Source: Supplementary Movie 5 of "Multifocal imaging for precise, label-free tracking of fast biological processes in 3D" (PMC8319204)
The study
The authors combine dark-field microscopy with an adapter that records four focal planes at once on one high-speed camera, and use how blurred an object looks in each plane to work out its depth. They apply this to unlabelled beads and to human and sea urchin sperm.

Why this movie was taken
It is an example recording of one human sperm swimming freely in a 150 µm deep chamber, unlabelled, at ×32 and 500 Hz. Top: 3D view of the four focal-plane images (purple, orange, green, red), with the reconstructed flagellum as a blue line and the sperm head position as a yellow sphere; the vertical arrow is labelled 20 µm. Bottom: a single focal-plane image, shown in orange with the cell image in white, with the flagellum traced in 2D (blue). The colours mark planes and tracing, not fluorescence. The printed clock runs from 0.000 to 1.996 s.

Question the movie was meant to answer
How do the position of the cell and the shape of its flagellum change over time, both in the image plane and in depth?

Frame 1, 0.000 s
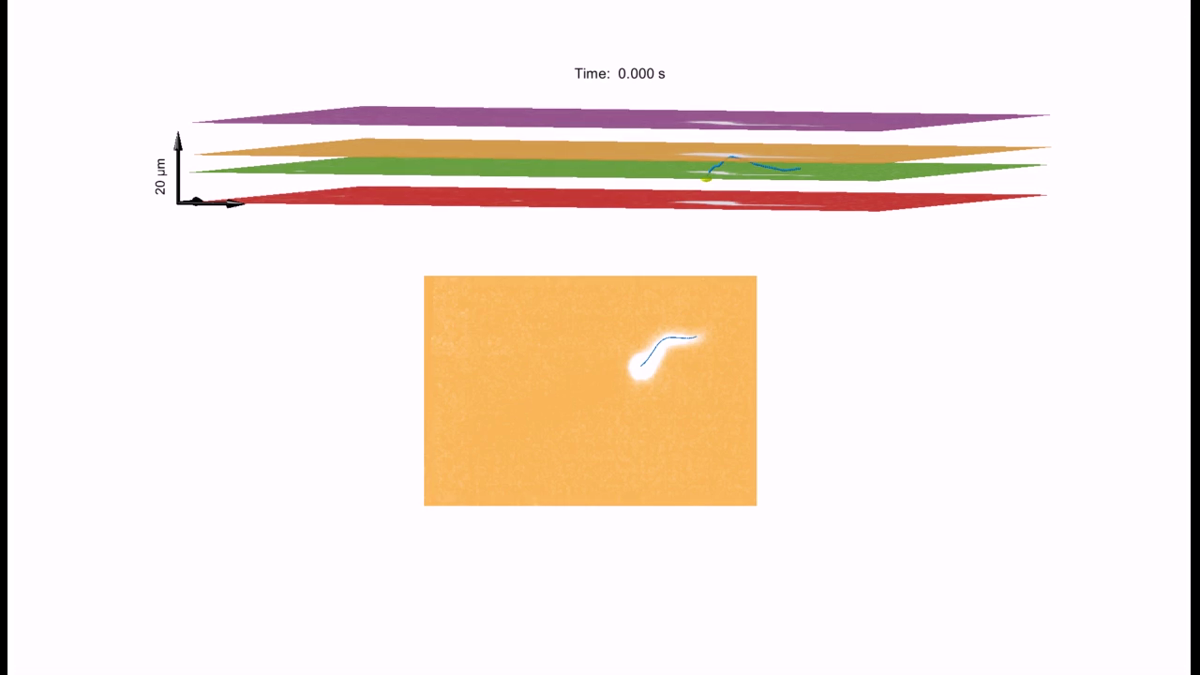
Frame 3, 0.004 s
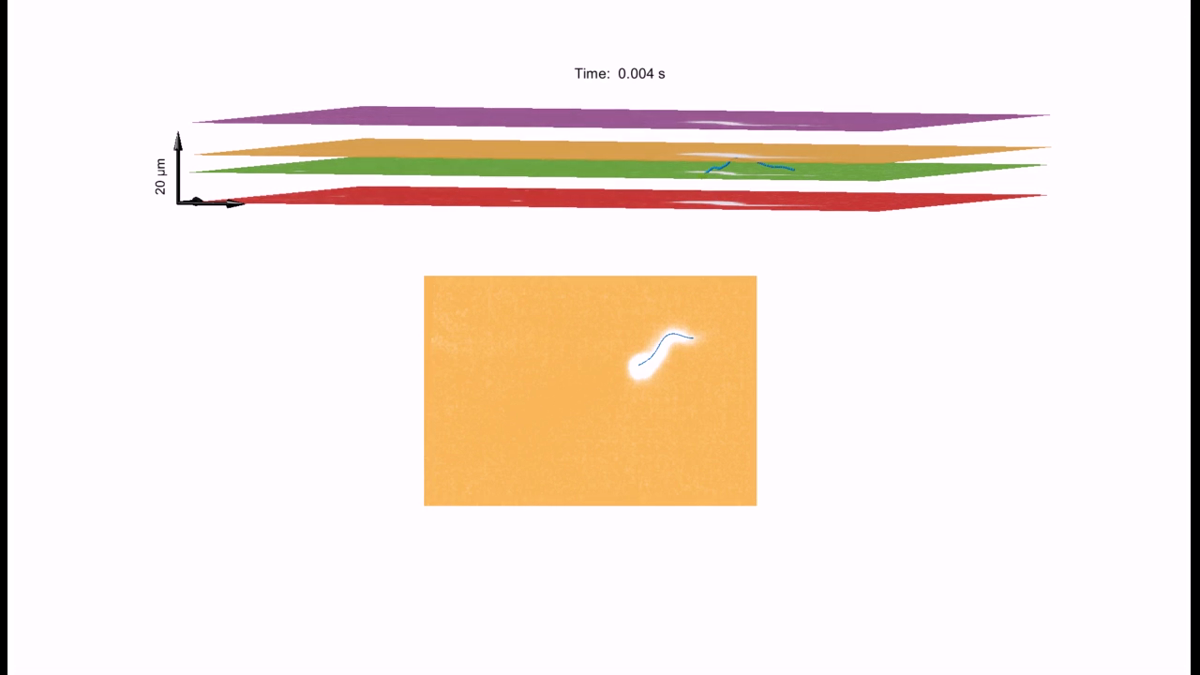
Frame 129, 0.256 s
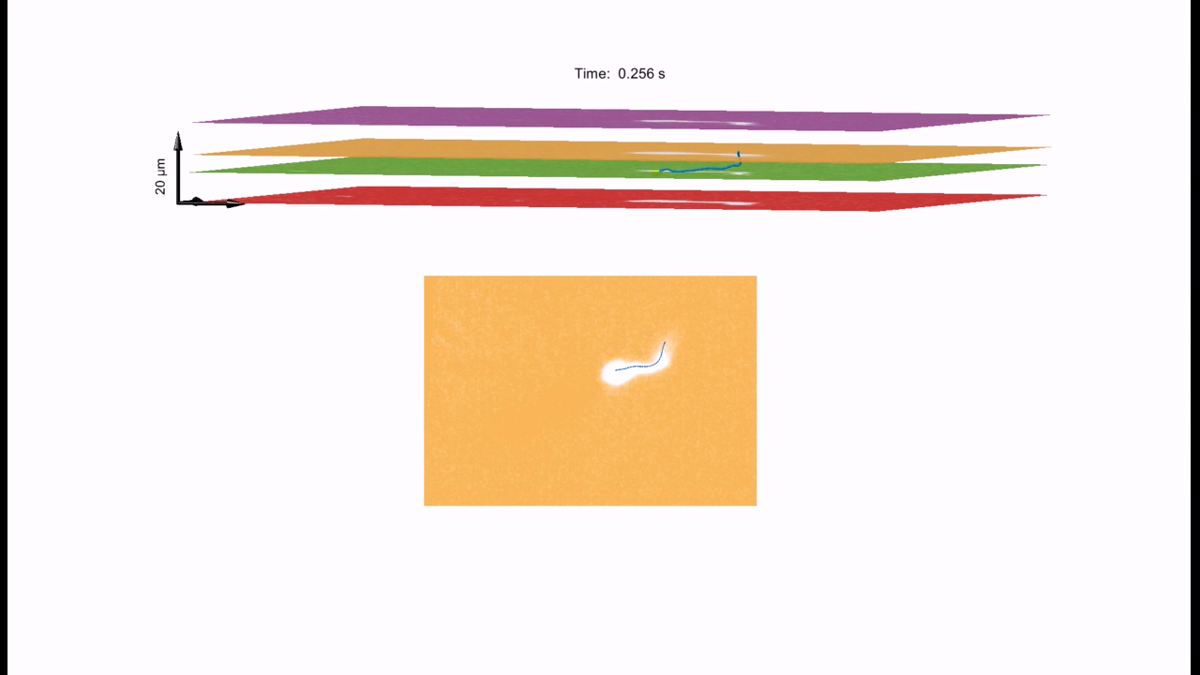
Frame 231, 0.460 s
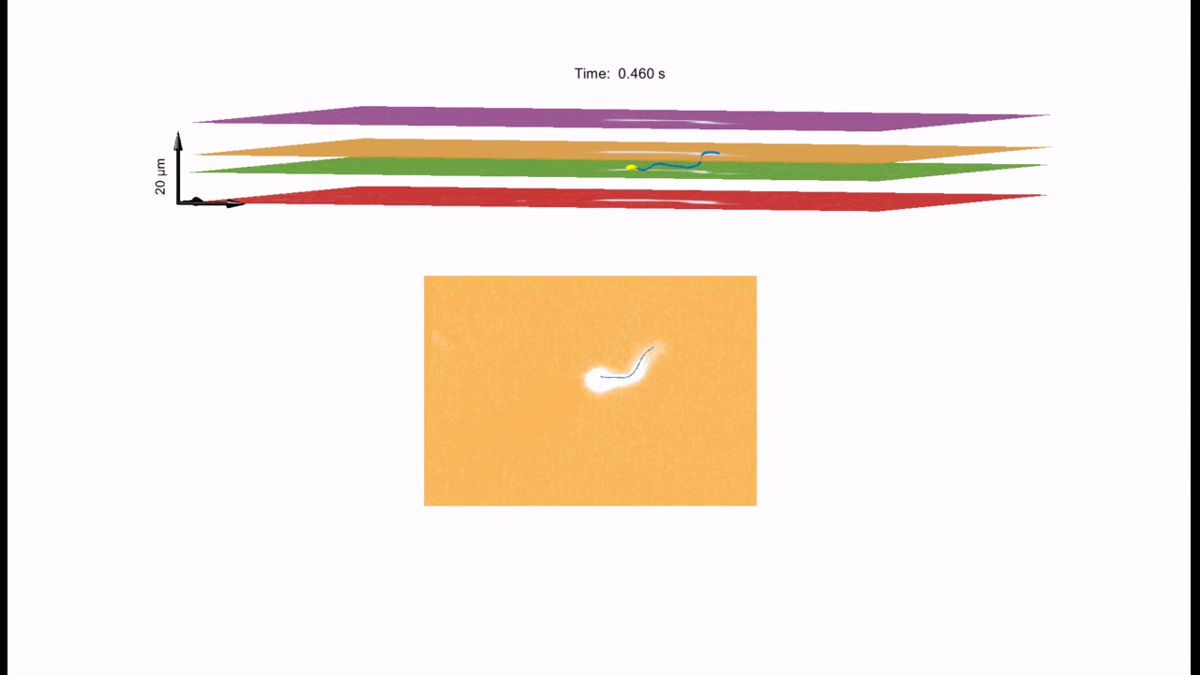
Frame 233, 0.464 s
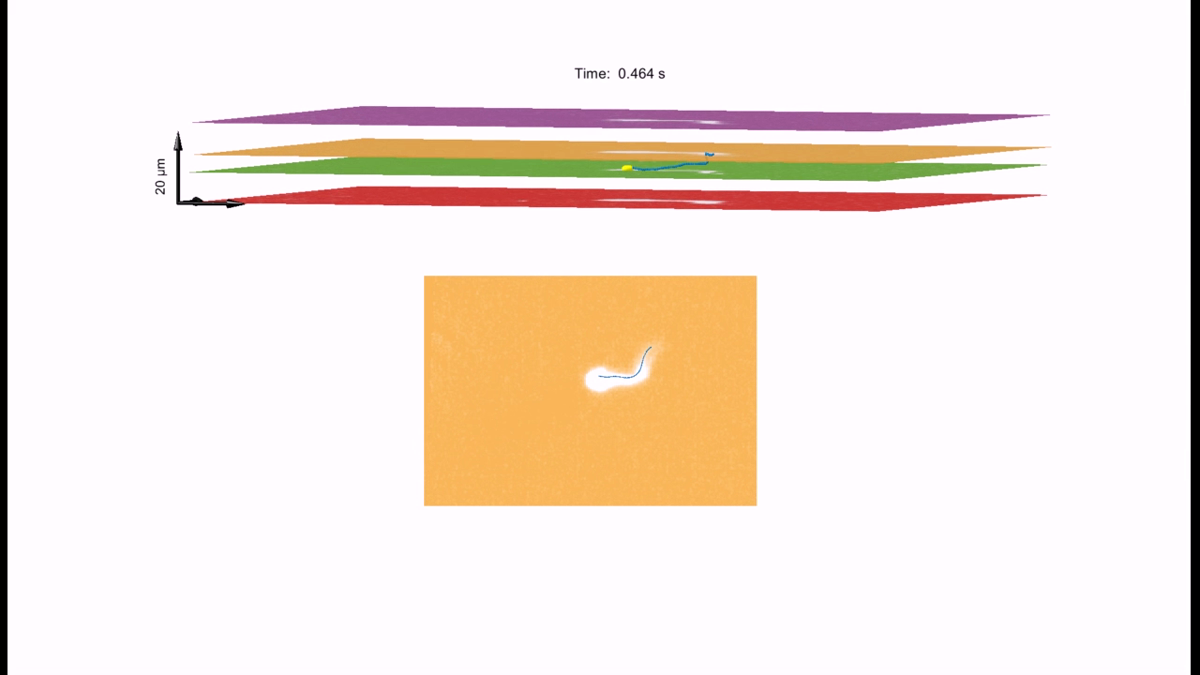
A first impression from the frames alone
The tail's elevation above the head seems to decay over the movie. Seen: up to about 0.6 s the tip usually sits well above the head (0.168, 0.256, 0.284, 0.456, 0.568 s; by eye often 3-6 µm on the 20 µm arrow). After about 1.25 s the tip is usually within 1-2 µm of head level (1.256, 1.312, 1.368, 1.536, 1.756, 1.824, 1.936 s), although tall arches or rises still occur at 1.508, 1.880 and 1.996 s. The notes follow only head depth and call it nearly constant, so they miss this trend. Inference: the cell slowly pitches from nose-down toward level, or its mean out-of-plane bend relaxes. Confounds: the late contact-sheet frames sample nearly the same cycle phases again and again, and a depth calibration that varies across the field could mimic the trend as the cell crosses it.

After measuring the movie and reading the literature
One sperm's raised tail slowly levels
In the 3D reconstruction of one human sperm, the far part of the tail sits on average about 2.8 µm above the part next to the head at the start and about 1.7 µm above it two seconds later, mainly because less of the tail is raised during each beat; whether the cell itself changed is not settled.

Limits first: this is one cell in one movie. Neither opened companion movie could test repetition, no stationary calibration object was available, and the raw plane images do not confirm the change.

The first reader noticed that the sperm's tail rides high early and nearer head level late. I removed the oblique view by projecting the 2D trace into the fitted 3D scene and measured all 500 decoded frames. The distal quarter lies 2.8 µm above the proximal tail in the first quarter second and 1.7 µm in the last. Over 18 beat cycles the slope is -0.54 ± 0.08 µm/s, bootstrap -0.71 to -0.36. The stills exaggerated it, through sampling and because more of the line is later hidden behind the orange plane. Hiding that depth band in every frame leaves the decline, and visible raised tail falls too. Relative to the head sphere the result is unsettled: two readouts of the sphere disagree.

Raised tail still reaches about 13.2-13.4 µm above the red plane; the share of the distal half raised falls from 0.42 to 0.15. The change builds up between about a fifth and a half of the tail and then levels off. Rigid pitching would keep growing to the tip. I therefore lean to relaxation of a one-sided bend, the second of the reader's two suggestions, at about 0.45. The cause is untested.

The main rival, at 0.35, is bias in the depth reconstruction. A purely additive position error is disfavoured: the proximal segment follows nearly the same track and stays flat, and a tail-weighted time term fits better than field position. But proximal depth is precise to only about 1.2 µm, and the distal tail dims during the crossing. The orange/green brightness index drifts the wrong way for a lowering tail, and halo width gives no support. These checks drift at matched height, so they are weak, but they count against me.

The paper partly shows this: Fig. 4a goes from arched to level, and Fig. 4b plots only the first second, with no comment in the passages read. Wall-related tilt and large out-of-plane excursions are known (PMC8249298), as is intermittent flattening (PMC4667638). What would be new is only the slow decline in this cell. The full 2.2 s source data and other cells would settle it.

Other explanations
1. Reconstruction bias that depends on field position, tail brightness or arc length (0.35). For: the distal tail dims during the crossing; raised heights cluster near 13.5 µm with abrupt jumps, and the paper's own test shows steps in inferred z (Fig. 3c); the raw-plane check fails. Against: the tail follows nearly the head's track, so an additive position error should move the proximal segment, which stays flat (+0.04 ± 0.04 µm/s). A tail-weighted time term leaves less residual (0.035) than a cubic in field position (0.047; constant 0.080), although adding field terms to it lowers the residual a little more (0.032). The paper reports no field curvature in grid images. Limit: proximal z precision is only about 1.2 µm, and brightness- or arc-length-dependent errors escape this test.
2. Rigid nose-down pitch returning to level (0.12). For: whole-tail slope falls. Against: change not linear along the tail; the proximal segment does not sink, whereas swimming along a 5° axis at about 55 µm/s would sink about 5 µm/s (inference). A wall-guided cell could be pitched without sinking, so not excluded.
3. Viewing geometry, occlusion or choice of frames alone (0.05): exaggerates but does not create the trend.
Remainder (0.03): other.

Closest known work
Nearest: PMC8249298 (opened in passages), holographic 3D tracking of human sperm near chamber walls: about 7 µm z-range of the beat, head height change 6.7 ± 3.2 µm in 2 s, oscillating nonplanarity, continuous rolling, and the idea that tail repulsion from a wall tilts the cell. Same: large z excursions and a tilt mechanism. Left as new: a decline of mean tail elevation over about 18 beats in one cell, which I did not find in the passages read.
PMC8319204 (source, opened in passages): same cell; first second plotted, no trend stated.
PMC4667638 (opened in passages): sperm switch intermittently to a flat mode within 1 µm of a surface; in human sperm only above 20 mPa·s, and with full confinement.
PMC6023239 (abstract only): Z-plane waves travel down mouse sperm flagella each beat.
Five searches showed no abstract reporting such a decline; this is not proof of absence.

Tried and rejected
Head-sphere height: two readouts disagree in sign; rejected as unusable. Orange/green brightness index, red and purple brightness and lower-panel halo width as independent depth checks: drift at matched height; against or inconclusive. Shadow height in Movie 6: 109 of 600 frames usable. Field-position polynomial: fits worse than a tail-weighted time term. Known weakness: some folded tips are missed, for example frame 183, and the depth path can follow the orange plane's edge when the line is faint (frames 711 and 823).

